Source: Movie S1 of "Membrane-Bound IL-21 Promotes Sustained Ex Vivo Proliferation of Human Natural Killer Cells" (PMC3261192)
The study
The authors grow human NK cells from blood donors by repeated stimulation with irradiated K562 feeder cells engineered to carry membrane-bound IL-21 or IL-15, and test the number, phenotype and function of the resulting NK cells.

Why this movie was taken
To watch individual contacts between expanded NK cells (from the part of the study using IL-21 feeder cells) and tumour targets. The targets are CHP134 human neuroblastoma cells loaded with calcein (green), a dye held inside cells while their membrane is intact; sudden loss of green is read as loss of membrane integrity. The NK cells are not described as dyed. They were added at 5 NK cells per target. No antibody is mentioned for this movie. Single panel, green fluorescence over brightfield, Nikon BioStation, one image every 4 min, 40 frames, stated total 2 h 40 min. No scale bar or printed clock. A white arrow appears in the first frame; the paper does not explain it.

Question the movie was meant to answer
How do NK cells and target cells interact over time, how long do contacts last, and does target fluorescence change?

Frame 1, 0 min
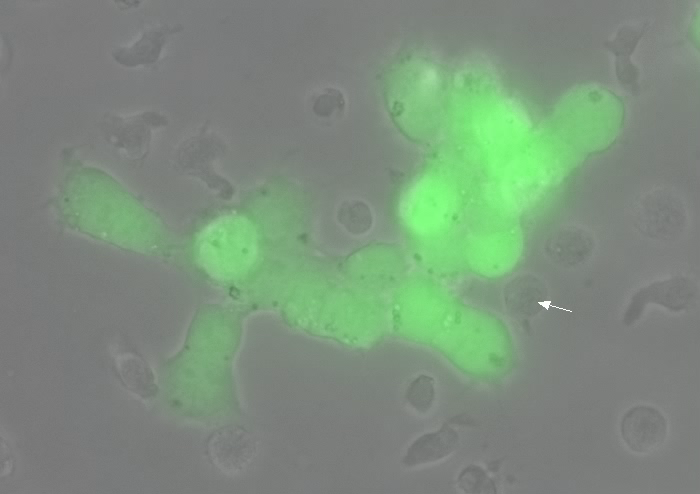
Two human cell types share this dish: a cluster of adherent CHP134 neuroblastoma cells, and around them unlabelled cells that are most likely the expanded NK cells. From other work, NK cells crawl over targets and weigh activating signals, through receptors such as NKG2D and DNAM-1, against inhibition by HLA class I, which neuroblastoma often expresses weakly. If activation wins, the NK cell adheres through LFA-1, forms a synapse and releases perforin and granzymes. With no antibody mentioned, any killing here would probably rest on this natural recognition. Calcein mainly reports the final membrane failure, so a target could be committed to granzyme-driven apoptosis while still retaining dye.

At the start, the targets appear intact: every identifiable one holds calcein throughout its body, and several remain elongated and attached to neighbours. The brighter rounded cells in the piled part of the cluster probably reflect thickness and uneven loading rather than health. Several presumed NK cells are elongated with a narrow tail, the polarised shape of crawling lymphocytes, while others are round. A few, including the arrowed cell, already lie against or very near targets, but one frame cannot separate a synapse from chance proximity, nor exclude that some undyed cells are targets that lost dye earlier.

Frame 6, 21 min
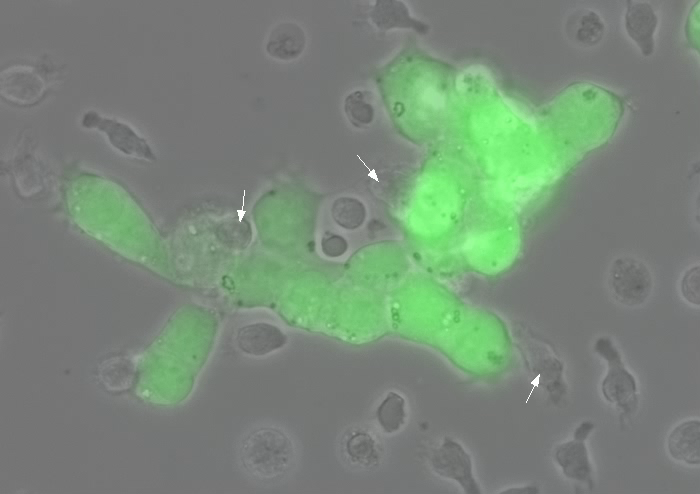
One neuroblastoma cell has lost its membrane barrier after contact with a presumed NK cell. The NK cell reached the rounded target by about 8 to 12 min, lay along it, then wedged between it and its neighbour. The target held calcein at 16 min, but by 21 min it was a swollen, granular, nearly dye-free body with the NK cell still on it. Touching neighbours keep their dye, which argues against bleaching or focus and suggests a locally delivered hit.

Loss within roughly 5 to 13 min of contact fits perforin-driven lysis better than death-receptor killing, which usually takes far longer. However, the target was already round at the start, so earlier damage or a second attacker beneath it remains possible.

Contact alone does not predict such rapid loss: the lower target, with an undyed cell at its side through most of this interval, has shortened and pulled in its edge yet retains calcein. The first arrowed cell likewise lingers near a dye-filled target; the arrows evidently follow chosen NK cells.

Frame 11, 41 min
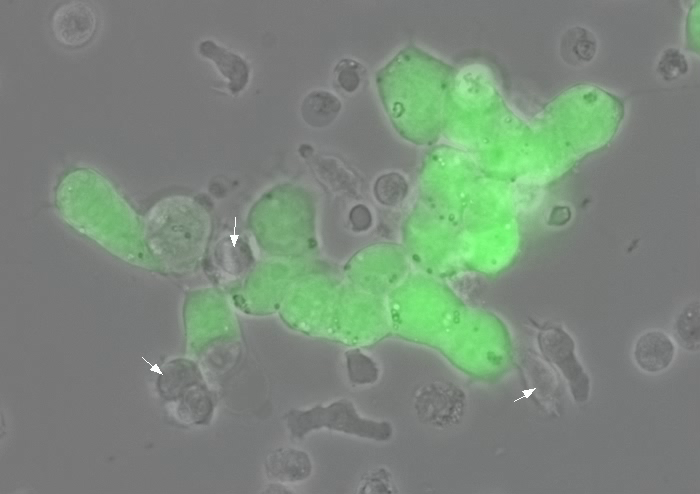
A second neuroblastoma cell has been lysed, and its loss corrects my earlier reading: the lower "target" was probably two joined cells. Calcein diffuses freely through cytoplasm, so the sharp line between the dye-free outer half and the filled inner half implies intact membrane between them. A crawling NK cell touched the outer end at 29 min and dye was gone by 33 min; a pale balloon of membrane then swelled beside the remains. Yet another undyed cell had sat there since before 21 min, so the newcomer may have delivered the decisive hit or merely added to earlier damage.

The first killer left its swollen victim by about 33 min and now lies against neighbours that still hold dye, perhaps probing them. In the pile, local brightness dropped at 25–29 min beside an arrowed NK cell and again at 37–41 min, possibly overlying targets lysing, though respreading could contribute. The cell at the outer end of the lower chain retains full calcein although the first arrowed NK cell has spread along it for most of 21–37 min.

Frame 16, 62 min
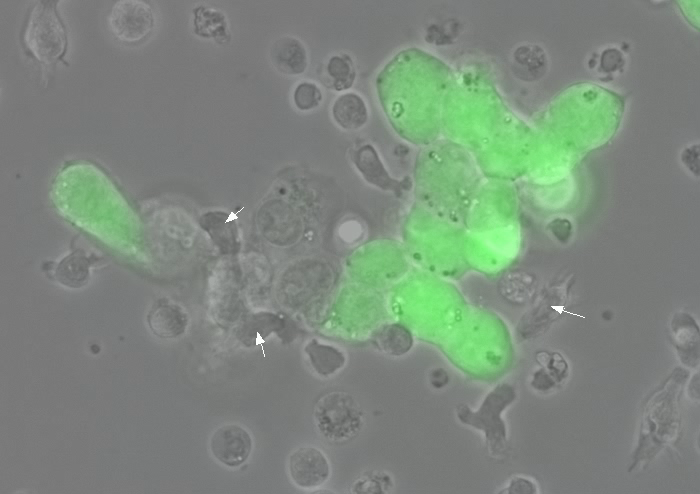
Killing has accelerated: four more neuroblastoma cells lose their membrane barrier within about 20 min, clustered where NK cells have gathered. The arrowed NK cell present at the first kill and a second undyed cell pressed deeply over the chain's near end cell at 45 min, and its dye was gone by 49 min. The rounded target above, touched by the same arrowed cell, emptied by 53 min, and the next cell along the chain by 57 min. This order suggests serial killing; in other work an NK cell spends only 5–10% of its granules per attack, and two to four can suffice [PMC9088006]. Other attackers are close enough to share credit.

The inner lower cell faded more gradually as another arrowed NK cell arrived, emptying between 57 and 62 min, though it also lifted out of focus. Two further cells dim without emptying: the upper central target loses about a third of its signal between 41 and 57 min, then steadies, and the next chain cell starts fading at 57–62 min. Partial pore damage with repair could explain this, as could thinning of the cell.

The chain's outer end cell again kept its dye although the first arrowed NK cell wrapped it at 45–49 min and returned at 57 min, so killing probably depends on strong synapse engagement rather than mere contact.

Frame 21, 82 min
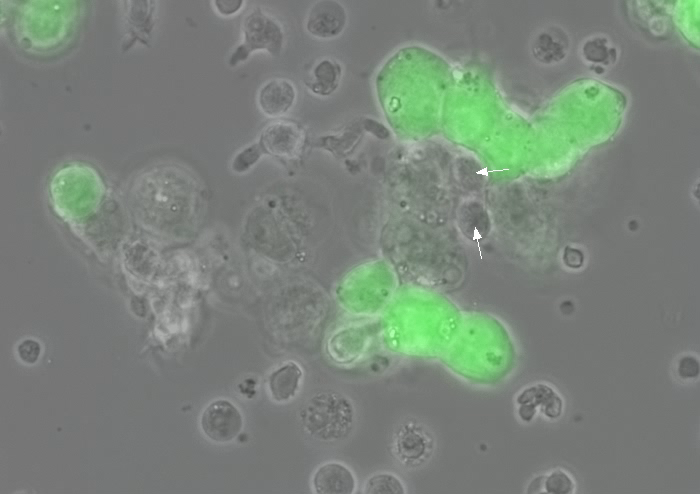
NK cells have now broken into the middle of the cluster, where killing appears serial. The upper central neuroblastoma cell, already dimmed by over a third, lost its remaining dye between 70 and 74 min, with an arrowed NK cell at its edge. A second arrowed NK cell, rounded beside the cluster at 74 min, had wedged between two targets by 78 min. The target on one side had already emptied; by 82 min the target on the other side and the one above had emptied too, with the NK cell between their remains. Three losses within about 8 min fit successive small granule releases, though the upper NK cell also touched the last victim. The wedged cell is probably the one the arrows have followed since the start, so its long failure at the chain's outer end may reflect that target's resistance rather than a weak killer.

The isolated outlying target was probably two joined cells: its inner half dimmed by 74 min and emptied by 78 min, while the outer half kept its dye. The lower-left cell leaked earlier and more slowly: it was down to about half its dye by 66 min, after an undyed cell reached its edge at 62 min, and that cell lay over it from 74 min, hiding part of its later course. Adjoining upper and lower targets remain filled, so damage still proceeds cell by cell.

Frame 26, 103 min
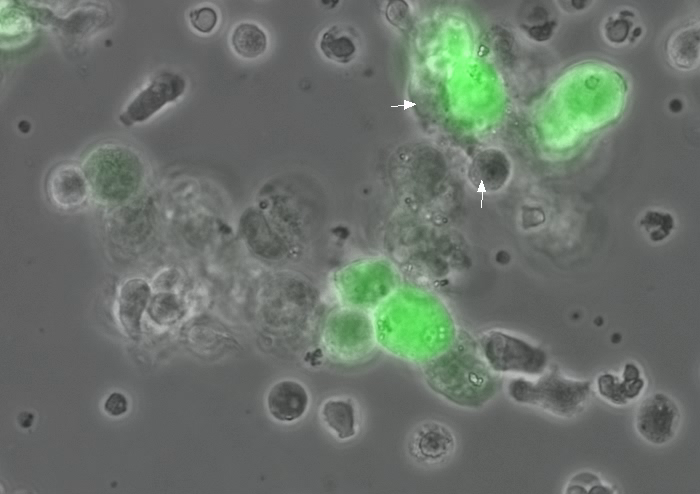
NK cells are now lysing targets at several edges of the cluster at once. An arrowed NK cell moved from the middle remains to the upper chain by 86 min and pressed over its middle cell at 90–94 min. That cell was dye-free by 98 min, splitting the chain, while the cells on either side stayed filled. The upper-left cell rounded up, then at 103 min showed patchy dye and a broken outline beside an arrowed NK cell, so it may be failing now.

The outlying target gives the clearest timing: an NK cell arrived between 94 and 98 min, and by 103 min the target had swollen and dimmed by more than half, as expected of perforin pores. The outer end cell of the lower chain, which had withstood repeated NK contact between 21 and 57 min, dimmed just as quickly after other NK cells reached it near 98 min. Its earlier survival was therefore not lasting resistance; a stronger attacker or added damage could explain the change.

The lower-left cell has held about half its original dye in a smooth outline since 86 min, so its leak has stopped and its membrane probably resealed. The rightmost target, beyond the break in the upper chain, stays filled although an arrowed NK cell reached its inner end by 98 min.

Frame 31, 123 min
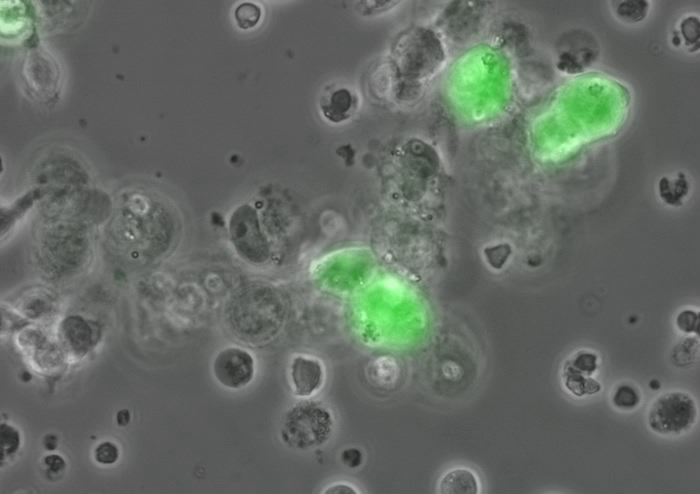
The NK cells complete several kills that were under way, but some contacts still fail to lyse their targets. By 107 min the lower end cell is a pale, dye-free balloon, and by 111 min the outlying cell has nearly emptied with an elongated NK cell alongside. Dimming before final loss fits perforin damage outpacing membrane repair. The patchy upper-left neuroblastoma cell, apparently displaced at 107 min, drains by 111 min.

The lower-left cell, steady until 103 min, dims again from 107 min and is only a pale ring by 115 min, so any resealing was temporary, or a new hit overwhelmed it.

The remaining upper target survives a longer test: NK cells, already at its edge at 98 min, press against it from 107 to about 119 min, then largely withdraw, and at 123 min it is rounded but dye-filled. The round, dimmer patch at their contact could be an overlapping NK cell or a target bleb. Weak activation, depleted granules or membrane repair could explain its survival, and delayed apoptosis is not excluded. The rightmost target and two adjoining lower cells also keep their dye, the larger lower one despite a round undyed body, perhaps an NK cell, over it at 107 min.

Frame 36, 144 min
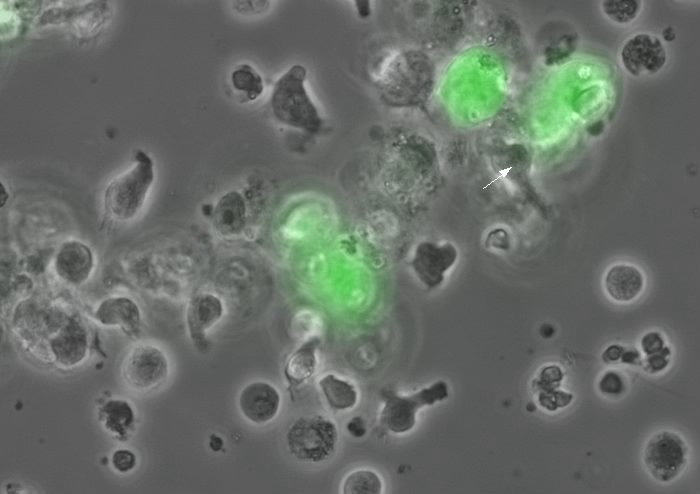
NK cells now press on the longest-surviving targets, but none clearly fails in this interval. The smaller lower neuroblastoma cell rounds up and pulls away from its neighbour by 131 min as an elongated NK cell comes alongside. By 135 min the NK cell has left its side and the target looks larger, dimmer and creased. Perforin pores could admit water and cause such swelling, but the cell has also lifted out of focus, and the lower pair together loses only about a tenth of its calcein signal between 131 and 144 min, when earlier victims lost nearly all of theirs within one or two frames. Rounding without dye loss could mean sublethal damage or simply lost attachment among dead neighbours. The larger cell of the pair blurs by 144 min with undyed cells at its lower edge, again without clear loss.

The rightmost target also keeps its membrane barrier as far as calcein can tell. An arrowed NK cell lies near its lower side at 139 min and by 144 min presses on the inner end, while a rounded outline, probably another undyed cell, lies over its outer half. The target dims and its edges blur, but its total signal falls by only about a tenth, which overlap and focus can explain. The upper target remains brightly filled despite NK cells reaching its side around 135 min, so contact still does not guarantee prompt lysis.

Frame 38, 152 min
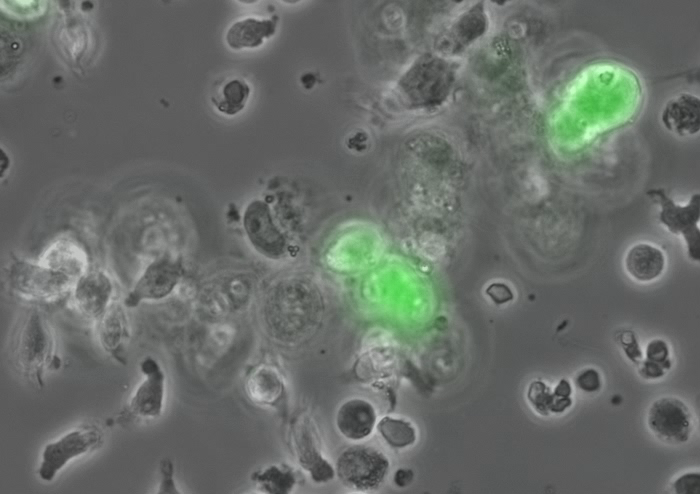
The NK cells finally lyse the upper neuroblastoma cell that had survived repeated contacts since about 98 min. The arrowed NK cell moves from the rightmost target to the upper target's lower side by 148 min. The target's dye then looks uneven, with a paler patch on one side, but its total signal is down only about a tenth, so the patch is probably a cell overlapping it. By 152 min only a faint, granular remnant with about a tenth of that signal remains, so the final membrane failure took no more than about 4 min. The arrowed cell may have delivered the decisive hit, but another undyed cell lies close by on the other side. In cytotoxic T cells, sublethal perforin hits add up when they come within about 50 min of each other [PMC8410835]; the same in NK cells could explain the late, abrupt collapse.

The rightmost target is bright and smooth-edged at 148 and 152 min; lost calcein would not return, so its dimmer look at 144 min was overlap or focus. Its waist, visible since about 107 min, may mark two joined cells. The lower pair also keeps its dye, the smaller cell without further swelling, so neither shows lysis.

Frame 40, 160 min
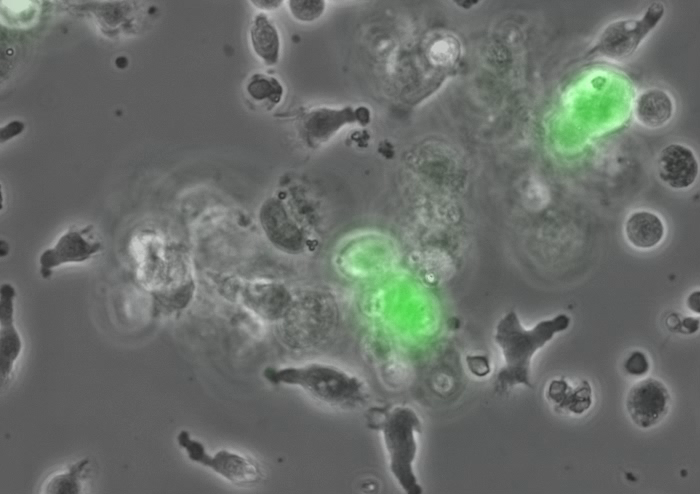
The NK cells cause no clear new lysis in these last 8 min, although they still crawl and probe. Both surviving neuroblastoma pairs keep strong calcein, within a few per cent of their level at 152 min. By 160 min a round undyed cell touches the outer side of the rightmost pair and an elongated one lies just above it, contacts too recent to judge. The smaller cell of the lower pair has a paler centre but a dye-filled, continuous outline, so its rounding since 131 min has not ended in membrane failure.

The upper target's faint residual dye fades further, consistent with final leakage. Several undyed cells, probably NK cells, gather on the dye-free remains at the left of the cluster, so dead targets may still hold or attract them.

Survivors this bright after 160 min argue that bleaching or general dye leakage cannot explain the other losses, and cell-by-cell loss, often minutes after NK contact, fits perforin-driven killing. Why these cells survive is unclear: lower activating ligand, stronger membrane repair, depleted NK granules or simply too little time are all possible.

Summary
Expanded NK cells killed most of this CHP134 neuroblastoma cluster, one target at a time. NK cells crawl over targets and, in other work, release perforin and granzymes where activating signals win. Here calcein marks only the final membrane failure; granules and receptors were not imaged.

At 0 min every identifiable target held dye. The first lost it between 16 and 21 min, after a presumed NK cell arrived at 8–12 min, and a second by 33 min beside a new arrival. Four more emptied between 45 and 62 min; the first killer, followed by its arrow, lay against two of them. From 70 to 82 min NK cells broke into the centre, where three losses within about 8 min suggest serial killing. By 103 min several edges were failing, and those targets emptied by 111 min. The upper target resisted repeated contacts, then collapsed between 148 and 152 min. At 160 min two target pairs still held strong calcein, so bleaching or general leakage cannot explain the cell-by-cell losses.

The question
The movie answers this partly. NK cells approach, press on or wedge between targets, and often stay or move to neighbours. Target fluorescence clearly does change: compare 0, 41, 103 and 160 min. Final loss usually fits within one or two 4-min intervals. Some targets dim first: the lower-left cell fell to about half by 66 min, steadied at 86–103 min and was a pale ring by 115 min.

Contact durations are less certain. The first killer stayed roughly 20–25 min, including after lysis (8–33 min), near the 10–20 min reported for granule killing of other adherent targets [PMC5216932]. The outlying target dimmed 5–9 min after contact (94–103 min). Contact alone was not enough: the lower chain's end cell kept its dye through repeated contact from 21 to 57 min and was lysed near 103 min, and the upper target survived NK cells at its side from 98 to 119 min. Undyed NK cells, overlapping bodies, 4-min sampling and no target-only control limit attribution. Arrows follow selected cells, so these durations are not averages.

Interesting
1. Dying targets swell and leave pale membrane balloons (21, 33–41 and 103–107 min). Perforin lysis is likely; granzyme-triggered gasdermin pores could contribute. I am confident of the swelling but not its mechanism. Test perforin-deficient NK cells, gasdermin E knockout targets and a membrane-impermeant DNA dye.

2. The upper target survived contacts for about 50 min, then collapsed within about 4 min, and the lower end cell also fell only to later attackers. Sublethal hits may add up, as shown for T cells [PMC8410835], or a stronger killer may have arrived; my confidence is low to moderate. Image target calcium, membrane-repair proteins and NK degranulation, counting hits per target.

3. Undyed, grape-like, fragmented bodies lie around the cluster from about 62 min on (clear at 103, 144 and 160 min). They could be apoptotic NK cells, killed targets' fragments or debris carried over from the NK culture. I am fairly sure of the appearance, but unsure of their origin. Track separately dyed NK cells with a caspase reporter, with and without targets.

